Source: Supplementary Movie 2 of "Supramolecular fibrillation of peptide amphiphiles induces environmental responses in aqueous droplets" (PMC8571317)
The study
The authors make a self-assembling peptide amphiphile in place, by reacting a non-assembling peptide precursor (PC8) with octanal (T8). They study this reaction in bulk water and inside water droplets, and ask what it does to the droplets. There are no cells.

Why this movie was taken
It images the reaction under confinement. Water droplets containing PC8 and Thioflavin T, buffered at pH 6, sit in dodecane oil with the surfactant Span 80 on a microscope slide. Octanal in dodecane is added at the top-right end of the emulsion and has to diffuse across the slide. Thioflavin T (green) becomes brighter with peptide β-sheets, as expected in the assembled product. Single-panel epifluorescence; no dyes other than Thioflavin T. Frames are about 30 s apart (21 frames, about 10 min, worked out from the stated playback speed); no clock is printed, and the exact moment of octanal addition relative to the first frame is not stated. Scale bar 100 µm.

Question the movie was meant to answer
Does Thioflavin T signal change in the droplets after octanal is added, when and where, and do the droplets themselves change?

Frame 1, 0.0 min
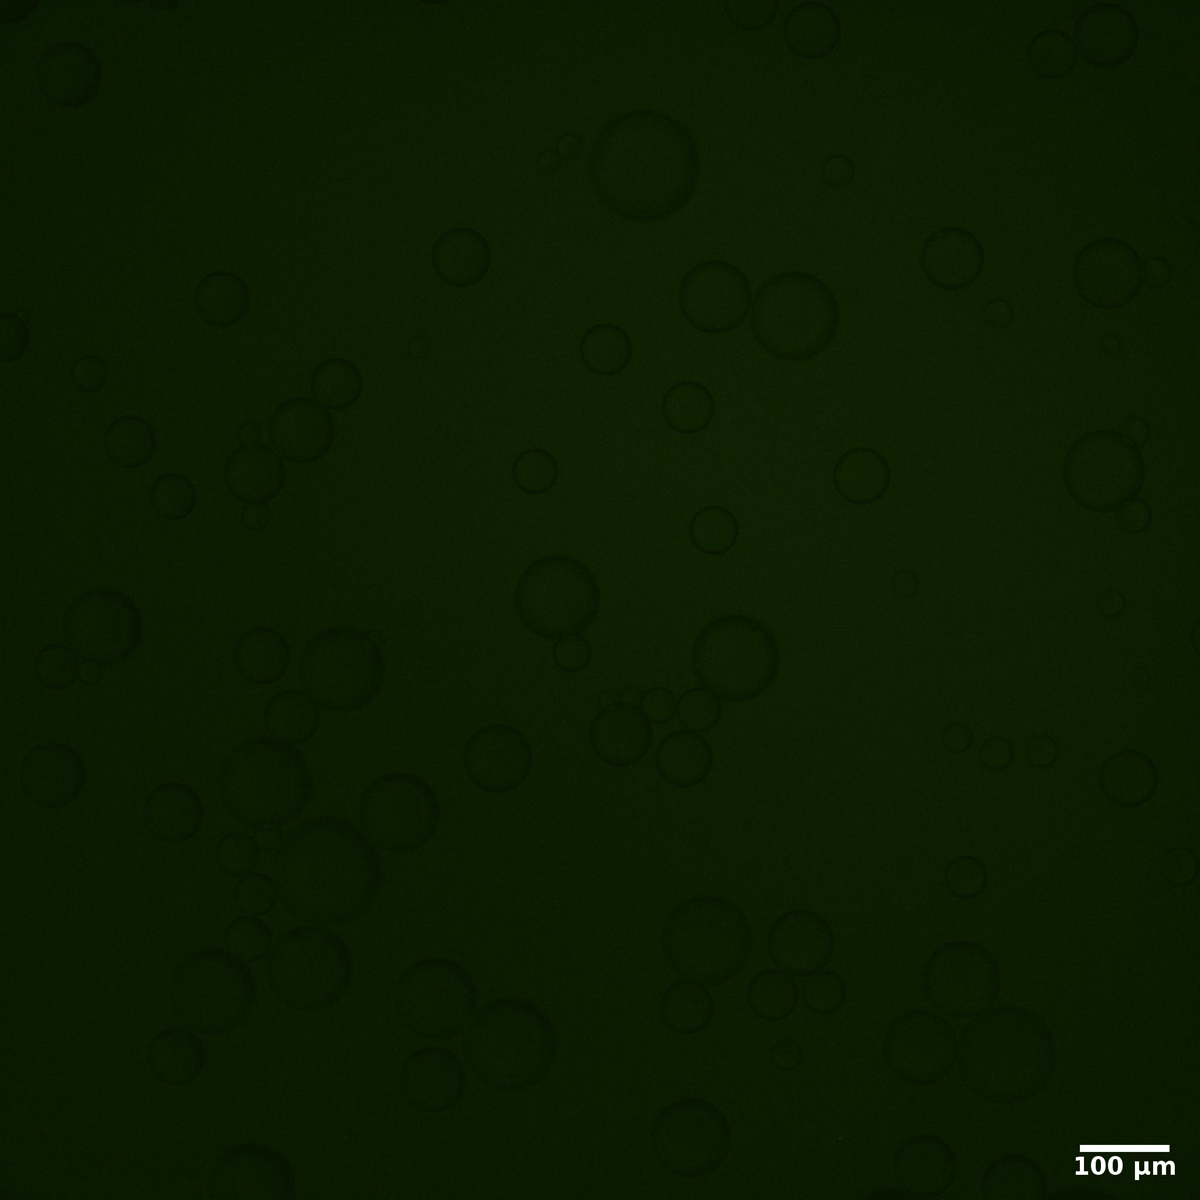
This is a two-phase chemical system without cells: water droplets, each a closed reactor holding the peptide precursor PC8 and Thioflavin T at pH 6, sit in dodecane. Span 80 coats their interfaces, lowering tension and resisting coalescence. PC8 alone does not assemble. Octanal, oil-soluble and sparingly soluble in water, must travel through the dodecane and react with PC8 at or across the interface. Joining the hydrophobic tail to the peptide head makes an amphiphile, which is expected to stack into β-sheet-rich assemblies. Thioflavin T fluoresces strongly when its rotation is restricted, as when it binds such sheets, so it reports assembly rather than the coupling reaction itself. Because octanal enters at one end of the emulsion, the experiment can test whether droplets respond in order of its arrival, and whether new amphiphile alters their interfaces.

At present the droplets show no sign of assembly. Even brightened, their interiors match the surrounding oil, with no bright rims or fibres; their dark outlines probably come from refraction. The broad brighter patch crosses oil and droplets alike, so it reflects uneven illumination. The droplets, roughly 25–120 µm across, are round, and many touch without visibly merging, consistent with stable, surfactant-covered interfaces. Octanal may already be diffusing, but it is invisible here.

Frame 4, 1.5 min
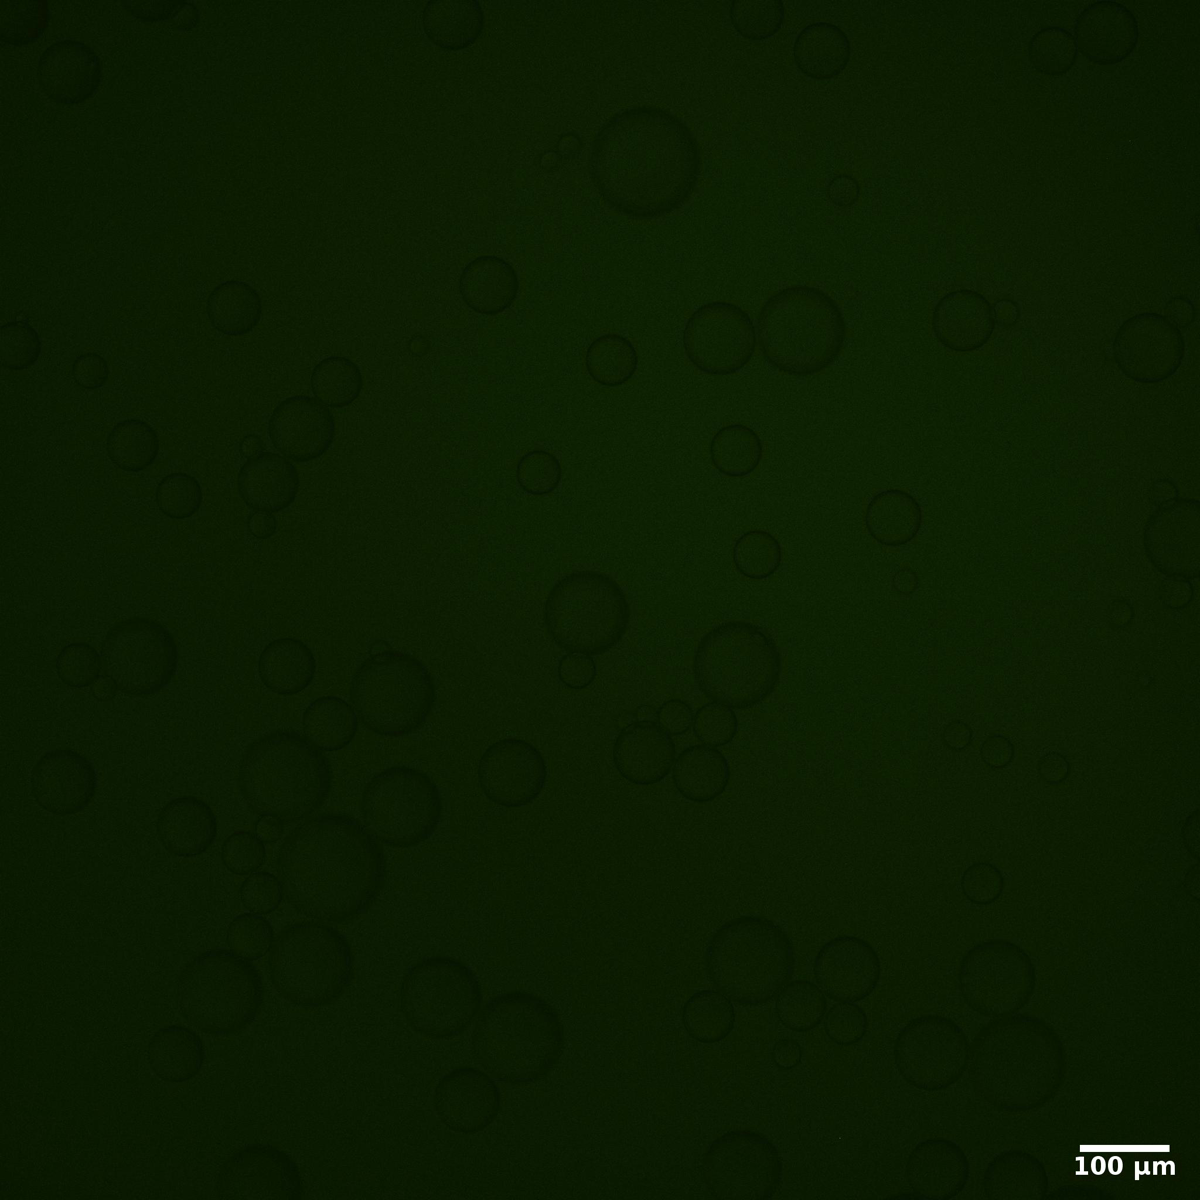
The droplets are being carried by the oil but are not yet visibly assembling peptide. Their interiors still match the surrounding oil, with no bright rim or aggregate even nearest the octanal end, so Thioflavin T reports no detectable β-sheet. Some coupling at the interfaces could still be under way, because product below the amount needed to assemble would be dark. Supply may also be limiting: by diffusion alone, a small molecule such as octanal should need several minutes to cross a millimetre of dodecane.

Many droplets drift in a shared direction, some by about 100 µm in 1.5 min, far beyond Brownian motion for this size. Their path runs roughly across the octanal axis, favouring oil flow, perhaps from the addition, over self-propulsion. A few, including the largest upper droplet, barely move and are probably pinned to the glass or sit in slower oil. Tracked droplets stay round and unchanged in size, and touching neighbours do not merge, so Span 80 still stabilises them.

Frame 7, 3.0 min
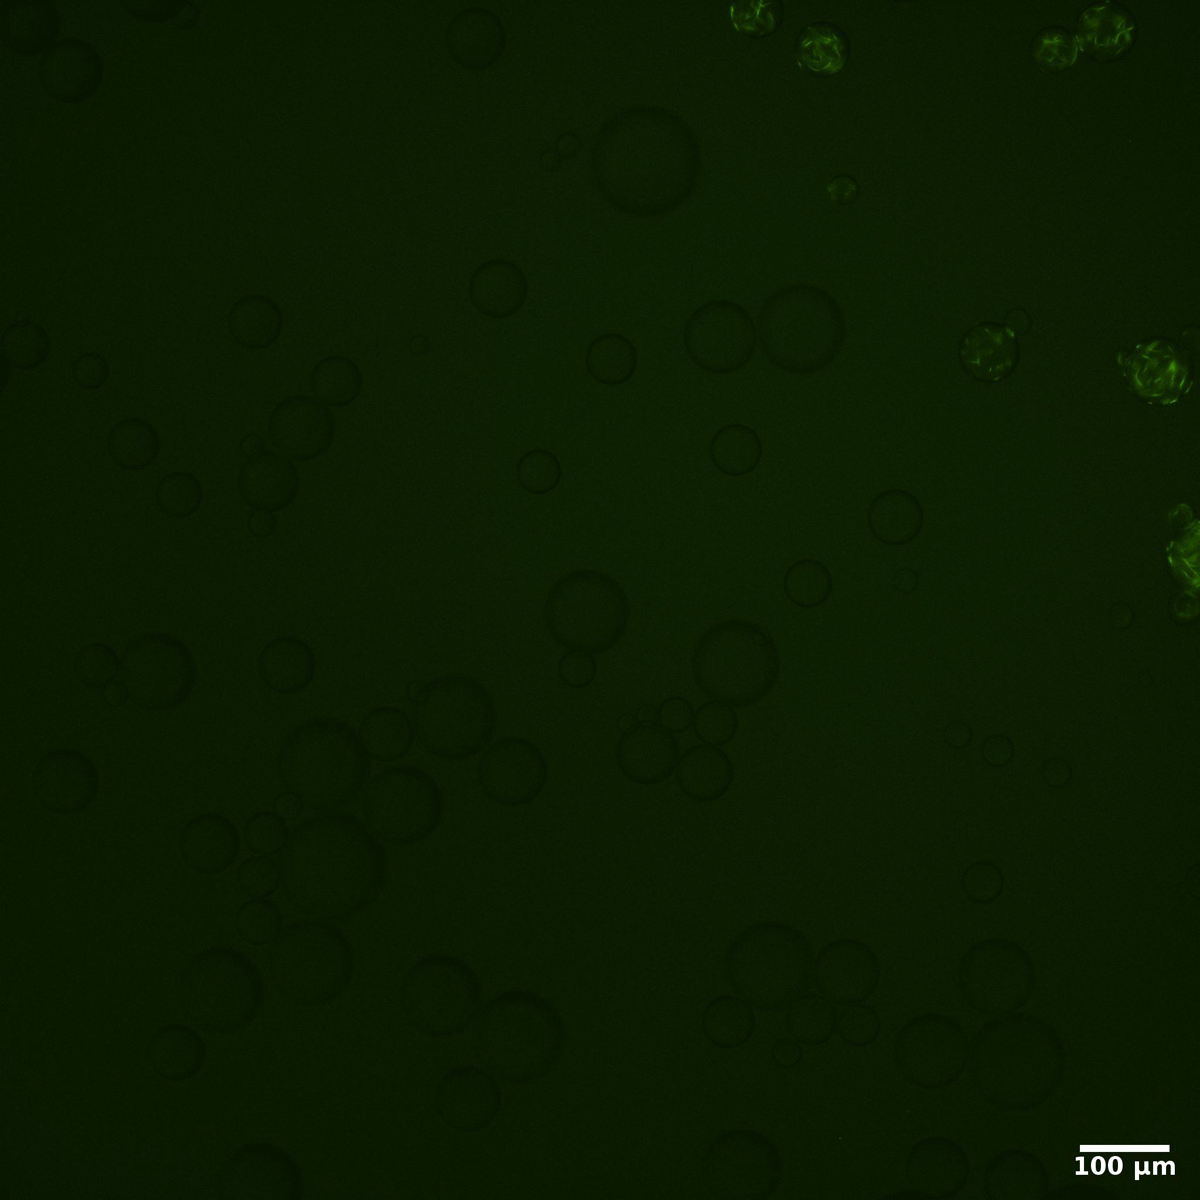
The droplets nearest the octanal end have begun assembling peptide amphiphile, the first sign that octanal has reached them and coupled to PC8. Thioflavin T first lights up at 2.5 min in a few droplets along that side; by 3.0 min these are much brighter and several neighbours farther in have joined, while the rest of the field stays dark. This order fits octanal spreading through the oil. Bulk flow is a less likely carrier, since most tracked droplets here move across the front or slightly against it.

Each droplet switches on within about 30–60 s, from no detectable signal to many bright, short streaks, probably bundled β-sheet fibres. Such abruptness suggests nucleation once product passes a threshold, then fast growth. Streaks appear across each droplet as well as at its edge, but epifluorescence overlays depths, so those over the centre may lie on the curved interface; a confocal stack of reacted droplets from the same study shows fibres lining the interface around a dark core. Both small and large droplets respond, yet a small one touching a lit droplet stays dark, so local supply or chance nucleation may matter. In the touching lit pair, fibres already brighten the contact, but the two do not merge. Lit droplets remain about the same size.

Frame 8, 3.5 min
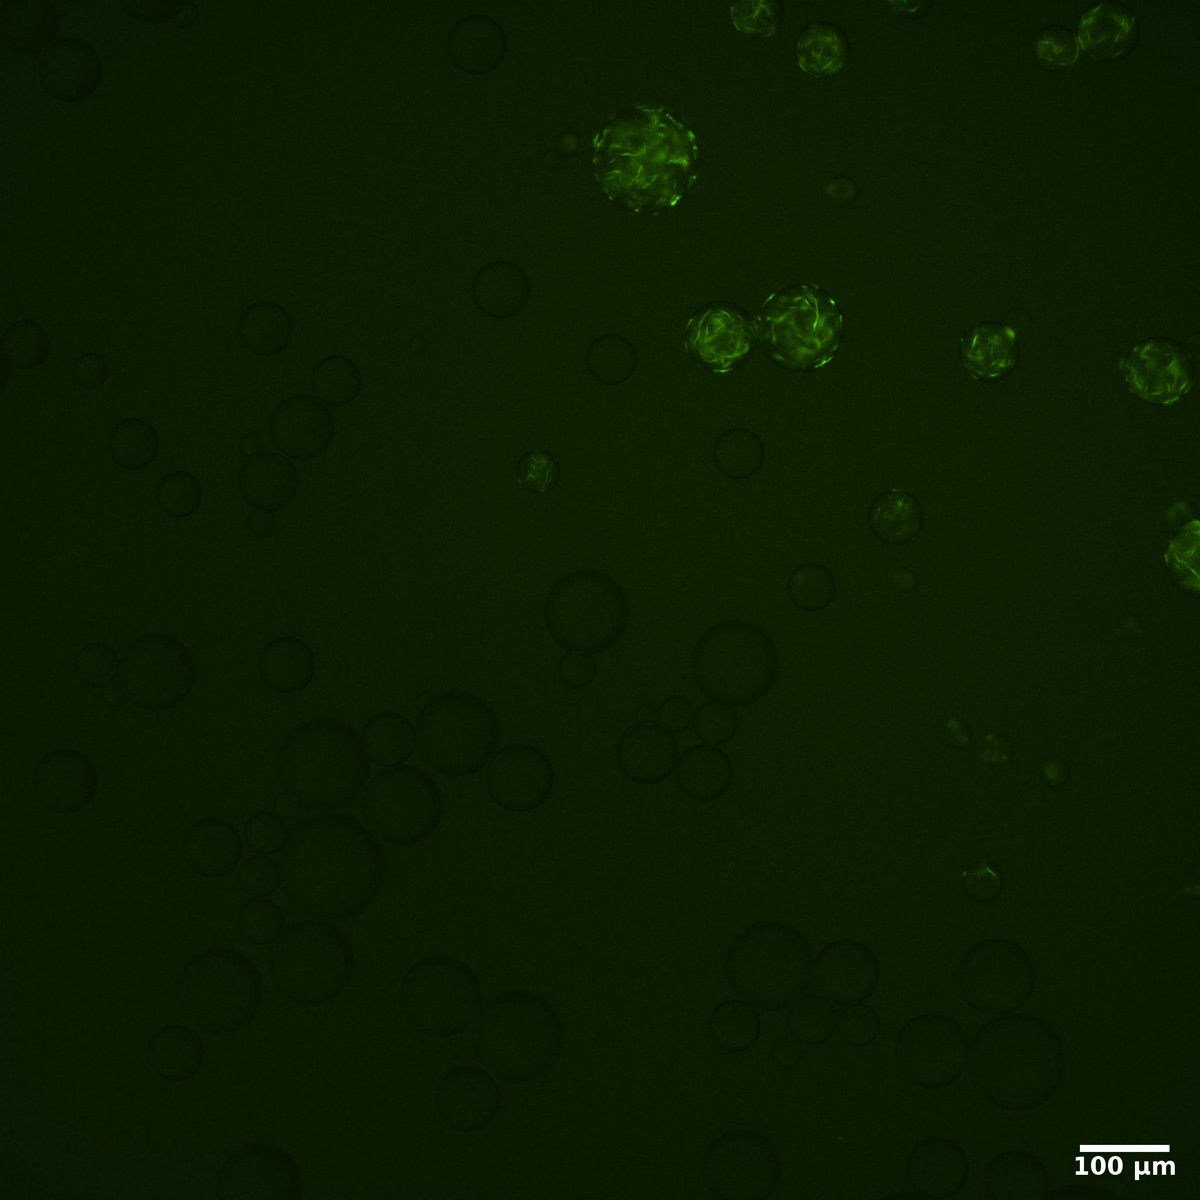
Peptide assembly is spreading deeper into the emulsion, as expected if octanal is crossing the oil. In one 30 s step, several dark droplets, including the largest upper one (about 120 µm) and a touching pair, fill with Thioflavin T-bright fibres. New signal appears a few hundred micrometres farther along the octanal-facing side, while the far side stays dark.

The front is ragged: one small droplet has fibres although some closer to the source remain dark, and the dark droplet touching a lit one is still dark. Chance nucleation would explain this, as would uneven octanal supply. Large droplets are not delayed despite their lower surface-to-volume ratio, perhaps because more volume offers more chances to nucleate.

Bright streaks lie along the interfaces and longer curved fibres cross the droplets in projection, as a network spread over the curved interface would.

Most droplets keep their size and shape, and touching lit pairs stay separate. One exception may be the first fusion: a small, newly lit droplet (about 40 µm) attached to a large lit one at the edge of the view is gone, either absorbed or carried out of sight. Most droplets have almost stopped drifting, so the spread of assembly does not depend on droplets being carried inward.

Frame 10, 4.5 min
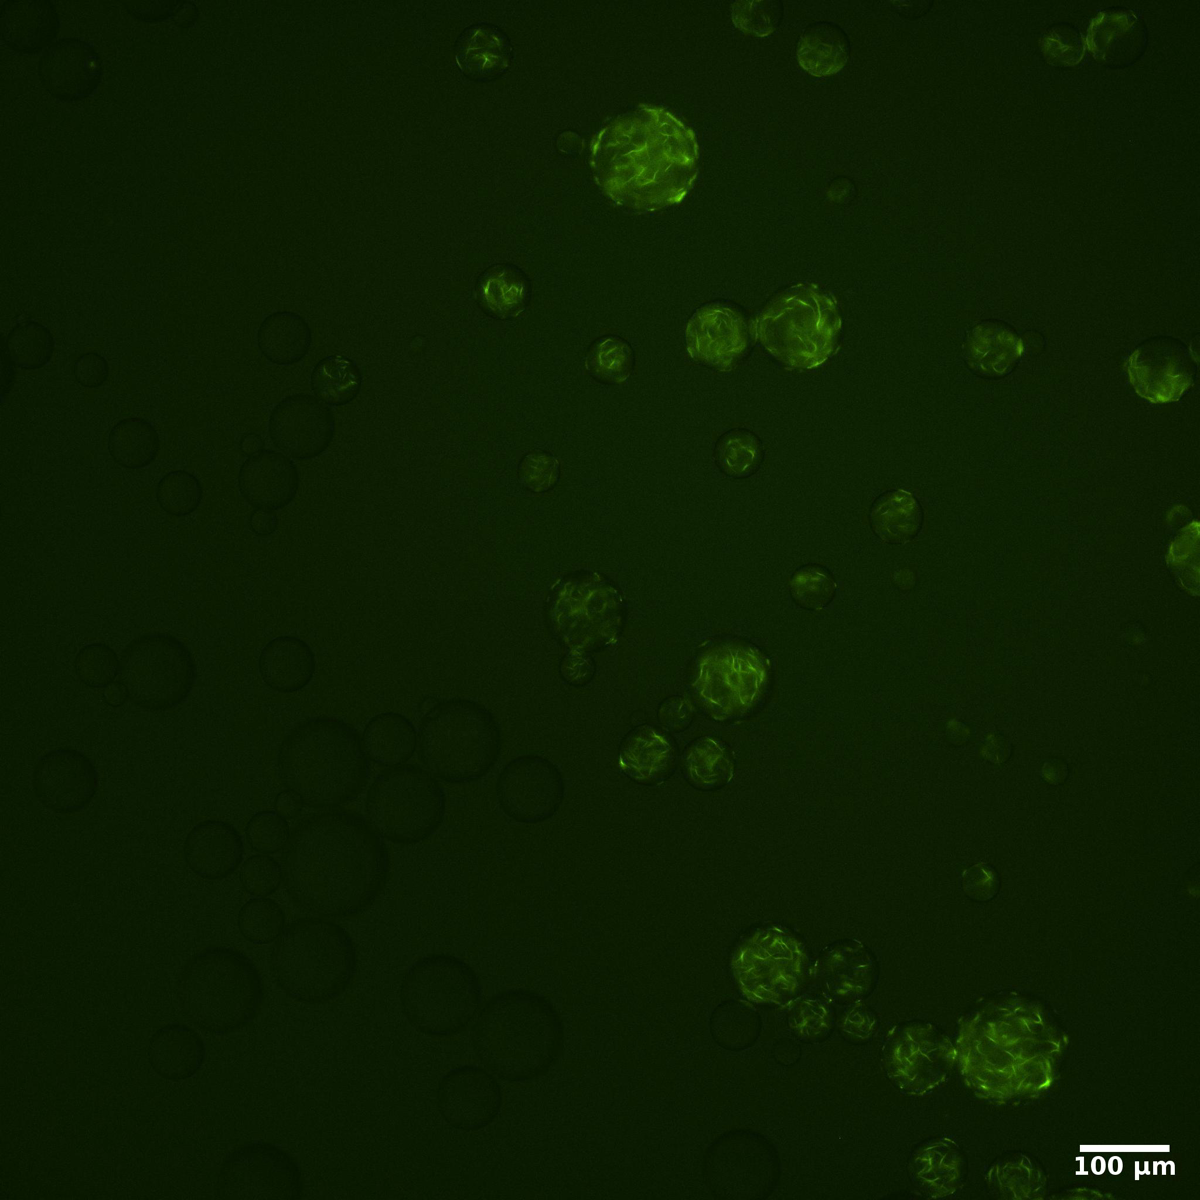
Assembling droplets are now merging. Already by 4.0 min two small droplets beside the largest upper one, the nearer faintly lit, have become one. Near the far lower edge of the octanal-facing side, two touching droplets (about 83 and 106 µm) lie dark at 3.5 min and fill with Thioflavin T-bright fibres by 4.0 min. By 4.5 min a single rounded droplet of about 125 µm replaces them, close to their combined volume, so its fibres have not stopped it rounding up. A small lit droplet in the central cluster also vanishes, probably absorbed by its larger neighbour. Span 80 no longer stabilises every interface: dark clusters still touch without merging, so assembly or octanal probably weakens the interface, perhaps through amphiphile displacing Span 80.

Several other lit pairs bulge toward each other and hold bright fibres at their contact, suggesting adhesion or incomplete fusion, with fibres perhaps bridging the junction. Meanwhile the front sweeps through the middle of the field, past a few dark stragglers. In some early-lit droplets the fibres now crowd one side, perhaps because the network is rearranging.

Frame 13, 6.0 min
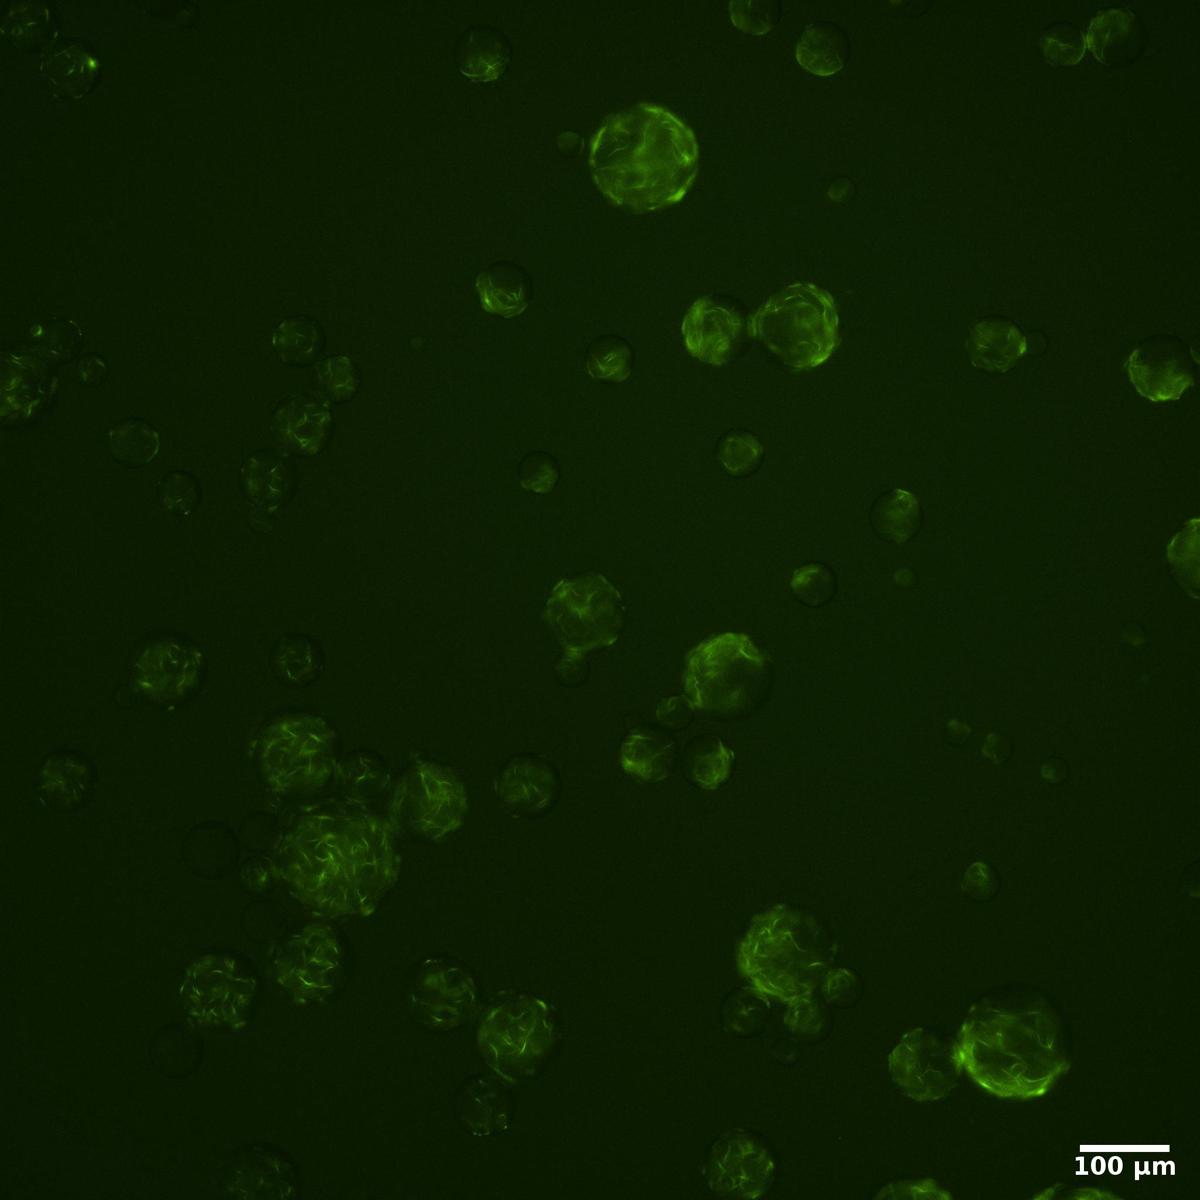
Octanal has now reached most of the emulsion, and assembly has crossed to its far side: within 1.5 min, most dark droplets have filled with Thioflavin T-bright fibres. A few small ones remain dark beside lit neighbours. The front advanced roughly 450 µm, about 300 µm/min and nearly as fast as in the previous 1.5 min. With the source outside the view, that pace cannot separate diffusion from diffusion helped by oil flow.

Most fusion again follows assembly. The far-side cluster touched without merging while dark, but after lighting up its largest droplet (about 119 µm) absorbs an 85–95 µm neighbour, leaving one close to their combined volume. Another lit pair fuses in the lower cluster. One far-side pair breaks this order: between 5.0 and 5.5 min droplets of about 83 and 47 µm, in contact for minutes, fuse while both still lack any Thioflavin T signal, and the product fills with fibres only by 6.0 min. Visible β-sheet is therefore not required. Octanal itself, or amphiphile not yet assembled, probably weakens the interface just ahead of the fibres.

In older droplets, separate streaks give way to broader bands and one-sided masses inside an unchanged outline. The crowded side differs between droplets, so probably fibres bundle or the network contracts, perhaps sliding over the interface.

